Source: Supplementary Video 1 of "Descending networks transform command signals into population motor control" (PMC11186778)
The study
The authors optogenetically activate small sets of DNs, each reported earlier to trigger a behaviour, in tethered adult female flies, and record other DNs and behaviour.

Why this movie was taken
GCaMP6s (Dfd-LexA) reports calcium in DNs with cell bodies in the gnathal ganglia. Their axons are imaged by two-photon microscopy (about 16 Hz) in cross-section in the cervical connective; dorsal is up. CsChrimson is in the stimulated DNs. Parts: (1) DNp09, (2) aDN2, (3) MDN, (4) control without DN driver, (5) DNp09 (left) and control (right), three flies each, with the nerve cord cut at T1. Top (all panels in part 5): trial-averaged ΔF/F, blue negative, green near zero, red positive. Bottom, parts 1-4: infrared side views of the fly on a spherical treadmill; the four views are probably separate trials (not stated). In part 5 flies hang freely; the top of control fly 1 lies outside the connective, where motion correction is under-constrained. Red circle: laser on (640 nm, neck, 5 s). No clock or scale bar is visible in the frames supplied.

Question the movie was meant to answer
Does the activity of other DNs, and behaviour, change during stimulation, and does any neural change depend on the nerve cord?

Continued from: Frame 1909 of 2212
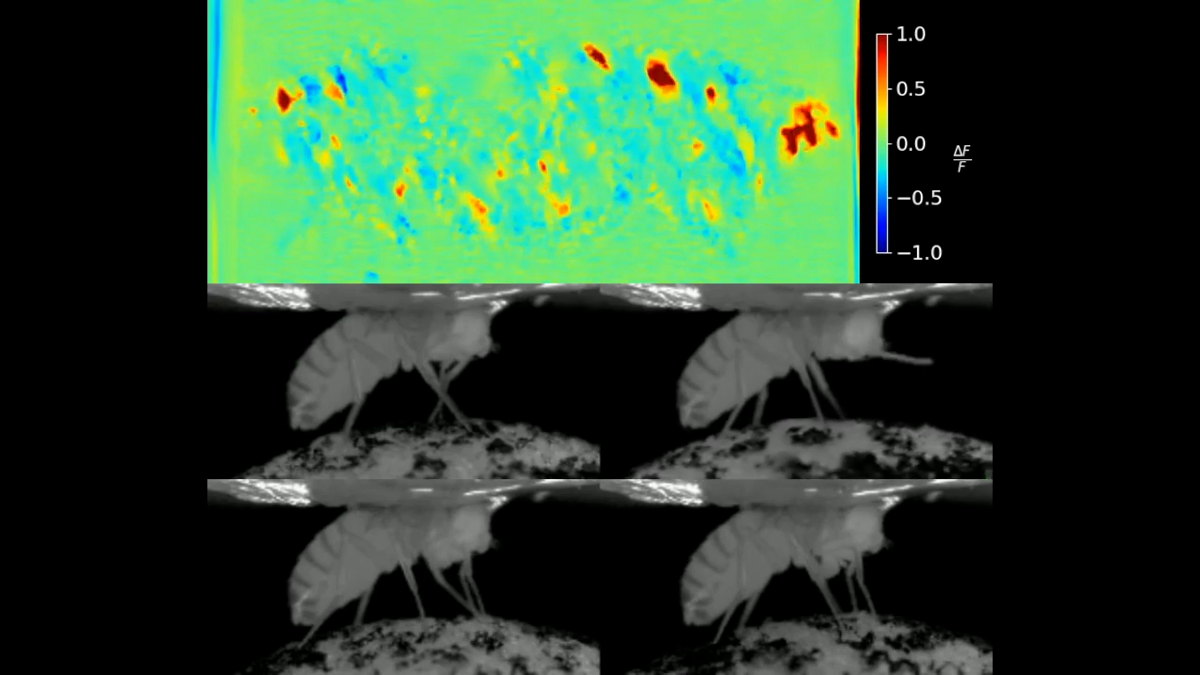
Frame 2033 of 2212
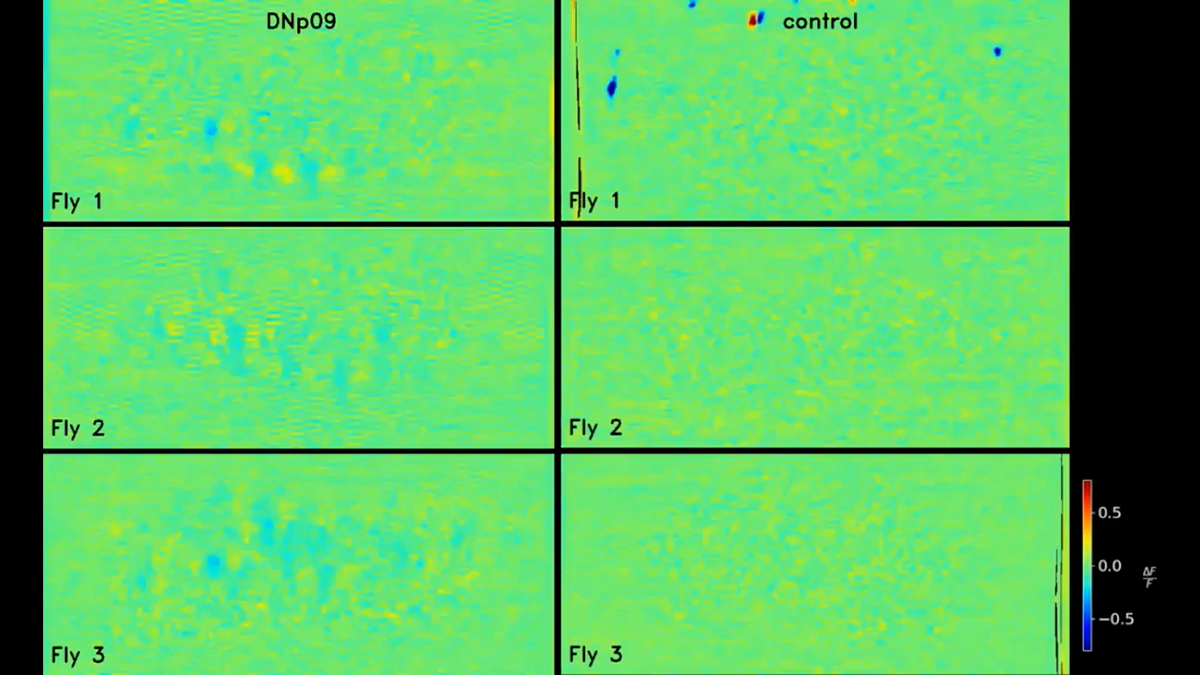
With the nerve cord cut at T1, the descending neurons' axons are severed from most of their motor targets but still joined to their cell bodies, so GCaMP6s in the neck can still report spikes from the brain. The cut also removes most ascending feedback about leg movement. If DNp09 still recruits these gnathal-ganglion axons, circuits within the head are probably enough; if not, the nerve cord is needed.

No laser marker is showing, so this is the pre-stimulus baseline. No fly shows broad recruitment, and calcium is much more even than in the stepping control just seen, as expected if less movement displaces the axons, although these flies also have different, slightly narrower scale limits. The DNp09 flies show somewhat larger weak decreases than the controls, with alternating rises and falls ventrally in fly 1; slow brightness drift, spontaneous firing or small shifts could explain these. The few extreme spots in control fly 1 lie mostly toward its unreliable top, so they are probably not DN activity.

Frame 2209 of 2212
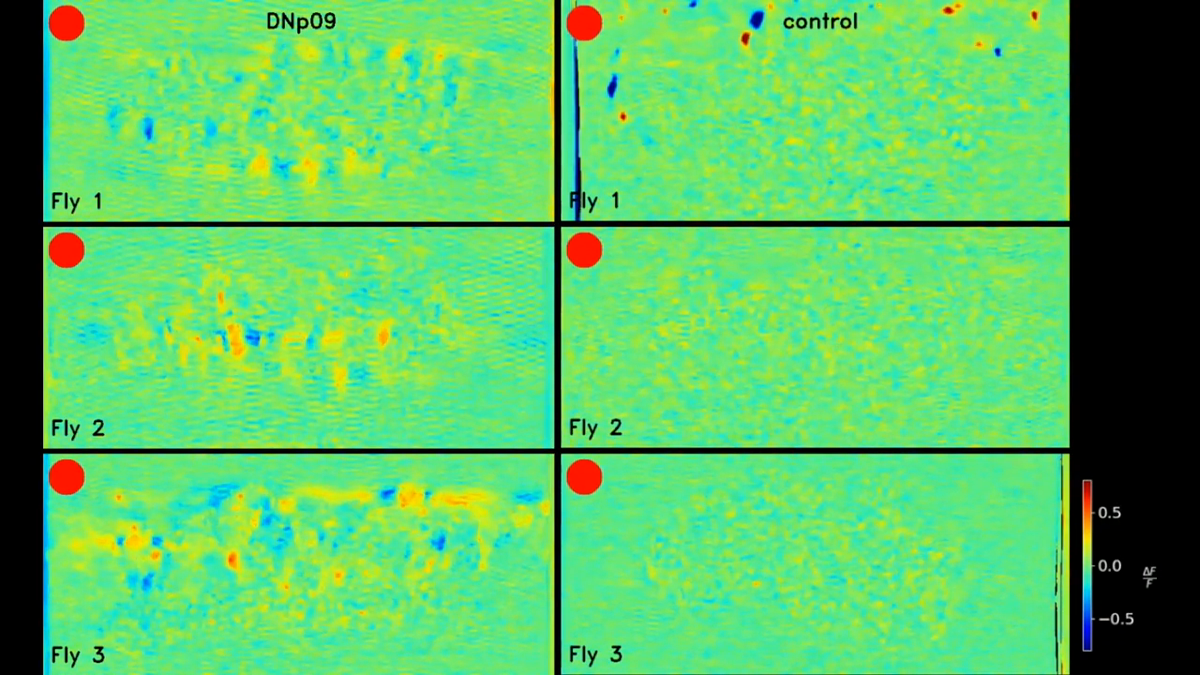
DNp09 still recruits gnathal-ganglion descending neurons after the nerve cord is cut, so circuits within the head are probably enough to start this response. Under light, GCaMP6s rises at compact ventral and more central sites in flies 1 and 2 and far more broadly in fly 3, peaking two to three seconds in. The driverless flies show only a fine mosaic, plus extreme spots at fly 1's unreliable top, arguing against light or heat.

The response then fades with the laser still on: by the end the responsive axons fall to about half of their peak in flies 1 and 2 and a third in fly 3, whereas the intact flies held a near plateau. Adapting DNp09 spiking, recruited inhibition or lost leg feedback could explain this, but these are different flies. Deep decreases between active sites suggest that some displacement remains, perhaps from head movement, so neither their depth nor the rises' size measures firing directly.

Onset timing should be read with care. In flies 1 and 2 the same axons drift upward through baseline during the last second before the marker, and a faint response pattern shows in all three DNp09 flies just before it. Temporal smoothing, marker timing or slow drift could do this; most of the rise still follows the light.

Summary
Descending neurons carry brain commands to motor circuits in the nerve cord. GCaMP6s reports calcium, a slow proxy for spiking, in gnathal-ganglion DN axons while CsChrimson drives a few chosen DNs.

- DNp09: Axons were near baseline at light-on (frame 273). Calcium then rose broadly, strongest near the midline, held near a plateau to light-off (421) and faded over a few seconds (565). Flies walked forward under light, one from a standstill; three of four stopped within about two seconds afterwards.
- aDN2: Walking stopped in all four views. Fewer clear rises peaked early and were outweighed by deepening decreases by light-off (721–869). Three flies raised paired forelegs to the head.
- MDN: From 1169 to 1317, all four walked backward; weak midline rises were joined by compact dorsal ones. Backward walking ended almost with the light, while the dorsal rises faded slowly (1461).
- No driver: A weak mosaic of rises and falls developed (1617–1765), with sharp rises only in the last moments, about 5 s after light-off (1909).
- Cord cut: DNp09 still recruited axons, whereas driverless flies showed only a fine mosaic, apart from unreliable spots in fly 1 (2209).

Tissue displacement probably contributes to both signs throughout.

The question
The movie answers most of this. Other DNs clearly change during DNp09 stimulation: frame 421 shows broad, mostly positive recruitment that is absent in the control at 1765. In a companion recording from the same study, spontaneous forward walking raised far fewer axons than DNp09 drive did. Frame 869 supports a smaller response to aDN2, some of which could be aDN2's own axons, and frame 1317 a mixed one to MDN. Both exceed the control's rises and falls, but displacement makes their size uncertain.

Behaviour changes with every driver. MDN turned the ball headward in all four views, reversing earlier forward walking in at least two; aDN2 halted walking and brought forelegs to the head; DNp09 sustained forward walking that mostly stopped after light-off, although three of its flies were already stepping. Single control flies also stopped or briefly stepped backward, but not together.

The nerve cord is probably not required to start DNp09 recruitment, since it persists after the cut in all three flies (2209). Whether the cord shapes its size or duration remains open.

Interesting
1. In cut flies, DNp09 recruitment peaked mid-stimulus and faded under continuing light, while intact flies held a near plateau. Ascending leg feedback might sustain DN firing. Confidence is low, because the flies, their mounting and the scale limits differ. Test: image the same axons before and after cutting, while also recording DNp09 spikes.

2. After MDN stimulation, two dorsal axons kept about half of their peak when midline axons had nearly faded and backward walking had ended. Some DNs might hold persistent activity, or simply start higher or clear calcium slowly. Confidence is moderate for the timing and low for the cause. Test: track single axons with a calcium-insensitive red marker to correct for movement, and record their spikes electrically.

3. Cut DNp09 flies responded differently: fly 1 mainly ventrally, fly 2 centrally, fly 3 broadly and dorsally. Recruitment might depend on internal state or CsChrimson level, or the imaged planes may differ. Confidence is moderate for the difference and low for its meaning. Test: identify axons across flies with sparse genetic labels, varying light intensity.

